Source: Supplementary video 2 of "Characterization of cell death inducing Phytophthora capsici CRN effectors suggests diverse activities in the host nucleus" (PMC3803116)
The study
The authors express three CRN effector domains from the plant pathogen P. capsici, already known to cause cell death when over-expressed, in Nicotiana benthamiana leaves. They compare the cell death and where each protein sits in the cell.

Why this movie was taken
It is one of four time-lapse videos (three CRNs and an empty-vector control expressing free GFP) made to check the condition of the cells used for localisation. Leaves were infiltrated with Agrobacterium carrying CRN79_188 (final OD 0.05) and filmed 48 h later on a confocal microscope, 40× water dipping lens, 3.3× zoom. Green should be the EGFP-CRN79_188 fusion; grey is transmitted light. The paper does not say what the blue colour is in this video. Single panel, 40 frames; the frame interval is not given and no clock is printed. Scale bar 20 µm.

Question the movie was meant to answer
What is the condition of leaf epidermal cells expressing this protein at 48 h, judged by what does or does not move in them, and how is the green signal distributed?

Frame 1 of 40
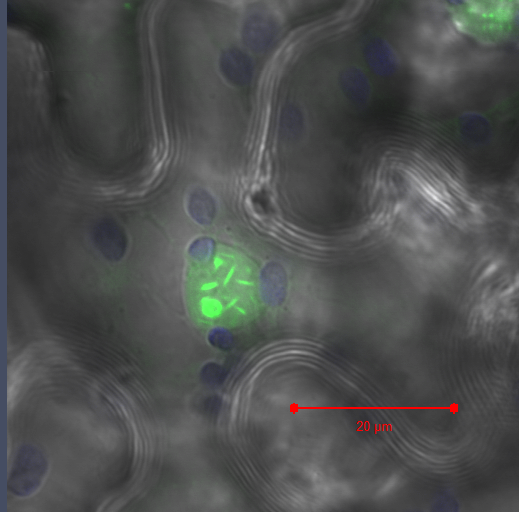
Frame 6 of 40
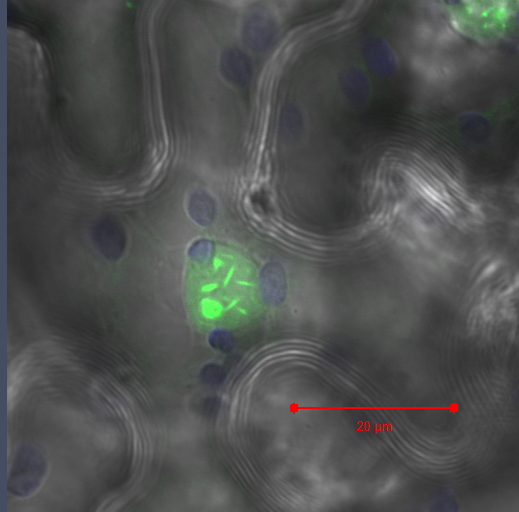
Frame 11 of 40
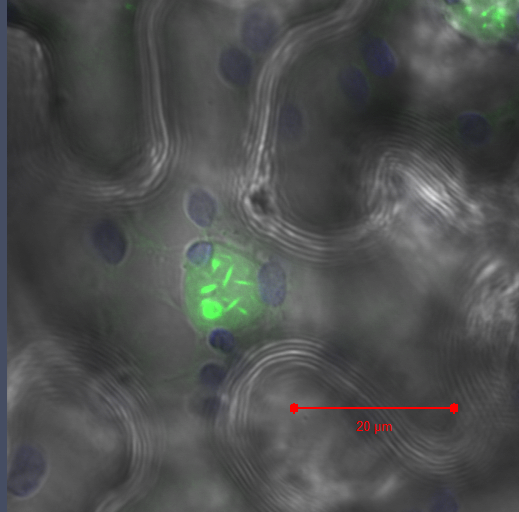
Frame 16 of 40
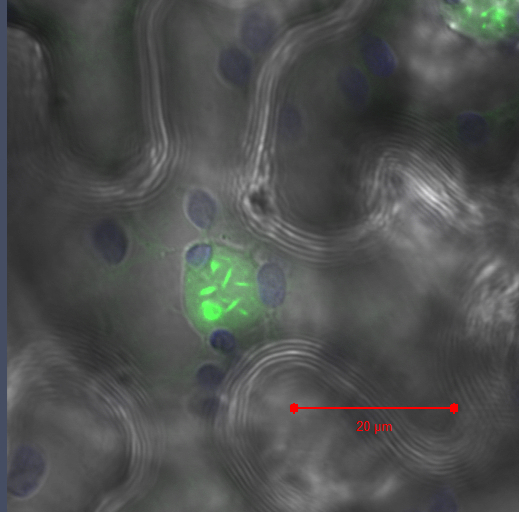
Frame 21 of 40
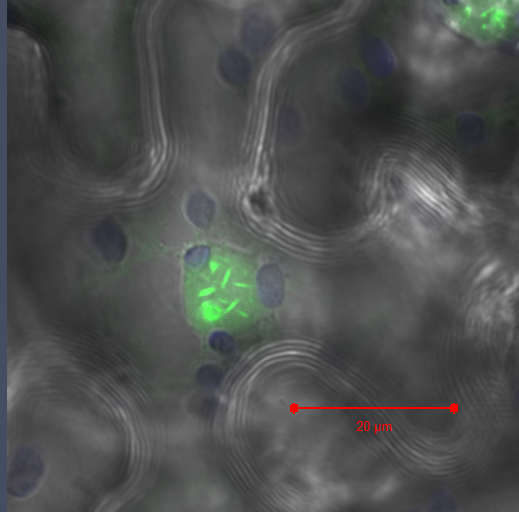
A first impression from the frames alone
Straight, persistent intranuclear rods made by the effector fusion, beside a diffuse pool. Seen: several straight or wedge-shaped assemblies about 2 µm long lie at different angles, keep their individual shapes and nearly keep their spacing through the movie. The second nucleus also has elongated assemblies, so this is not limited to one nucleus. Inference: straight edges and lasting shape suggest ordered, solid-like assemblies rather than liquid droplets, which tend to round up. They could be crystal- or filament-like fusion protein, or fusion coating a host structure. Stress-induced nuclear actin-cofilin rods known from other eukaryotes are one candidate, with no evidence for them here. Overexpression may be the cause.

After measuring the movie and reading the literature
Effector protein forms lasting rods in plant nuclei
A plant-pathogen protein carrying a green tag gathers into short straight rods that last through the movie in the one leaf nucleus that could be seen clearly, and the authors already reported and pictured such structures as filaments.

Tests that would decide what the rods are (bleaching recovery, actin labelling, an expression or tag series, electron microscopy) cannot be run here. One part of the first reader's observation also failed: I find no clear straight rod in the second nucleus.

In the main nucleus the observation holds. Beside a diffuse pool and a large round bright body there are five straight rods, 1.2 to 2.6 µm long, and a wedge. Four rods and the wedge are followed in 40 of 40 frames. An automatic identity rule gives elongated tracks of 38 to 40 frames here, at most 6 in the granular CRN20_624 nucleus, and none with free GFP. CRN83_152 is too coarse to test.

The rods are not perfectly constant. Three shorten and one lengthens, and one of six spacings grows by 20%. All four long rods turn the same way, yet a rigid fit still leaves 0.10 to 0.39 µm, so they move only roughly as one body, and some of the motion is tissue drift. Because the round body fades in one nucleus and brightens in the other, I read most of the change as a focus shift, but there is no z-stack.

In the second nucleus, cut by the field edge, objects look bent or oblique by eye but reach aspect ratio only 1.9, apart from one bent or merged shape at 2.9. The movie therefore gives 1 of 2 nuclei with clear rods.

Lasting elongation argues against rounded droplets. 'Solid-like' remains an inference without a frame interval. Self-assembly, possibly aided by tag or expression, is my preferred cause; a coated host filament stays open. Nothing here supports actin-cofilin rods.

The paper already reports the finding. It says CRN79_188 'consistently' gave filament-like nuclear structures, links these patterns to the videos, and shows filaments in 4 of 4 pictured nuclei (Figs 5 and 6). It discusses self-assembly, F-actin, over-expression and the tag. Figures 1 to 4 add no nuclear images of this protein. An earlier paper by the group saw it in nuclear bodies and around the nucleolus.

What is left is small: measured persistence in one nucleus, and a bright nucleolus-like body where Fig. 5 shows a dark nucleolus, without a marker to prove it. The finding is real and already published.

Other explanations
1) The fusion coats a host filament such as nuclear F-actin: about 25%. Raised by the authors, citing the TVCV movement protein. No actin marker, so untested. 2) Stress-type actin-cofilin rods, a subset of 1: about 5%. Known by abstract in other organisms; no evidence here. 3) Over-expression or tag artefact: not excluded, and overlaps with self-assembly. For: the authors concede unnatural levels and cannot exclude an effect of the N-terminal EGFP. Against: OD 0.05 to 0.1 was chosen to limit this, and at 2 days the three fusions have broadly similar bands by western blot with different patterns (the 83_152 band falls by day 4). 4) Liquid droplets: under 5%; aspect ratios of 3 to 5 last all movie in three rods, though the interval is unknown. 5) Rods growing or dissolving: about 10%. Lengths do change in both directions, but the round bodies fade in one nucleus and brighten in the other, so focus shift or tilt is simpler; no z-stack to test it. 6) Imaging artefact: under 2%; many angles, none along scan lines, and tracked over 40 frames.

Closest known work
PMC3803116 (source; opened) is the nearest: same protein, host and time point, same filaments. Left as new: only the measured persistence and approximate common motion of individual rods, in one nucleus. PMC3607596 (same group; opened at passages): CRN79_188 in 'unknown nuclear bodies' and around the nucleolus; no filaments described in the passages read, and its figures were not seen. PMC4444017 (opened at search words): PcCRN4, nuclear, no filaments in those passages. Abstracts only: PMC5225641, PMC8635511, PMC5053997 (actin-cofilin rods in other organisms); PMC4886637 (PsCRN63 dimers). A resemblance, not a test.

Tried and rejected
Counting elongated objects per frame as a specific control: failed on the granular CRN20_624 nucleus, with 1 to 7 false calls per frame; replaced by track length, which separates the two. Straight rods in the second nucleus: not supported by measurement. Strict rigid-body motion: only approximate. Rods visible as dense bodies in transmitted light: no consistent contrast, about -2 to +4 grey levels. Round bright body as another rod assembly: it matches a nucleolus-like body. A check failed on an import.

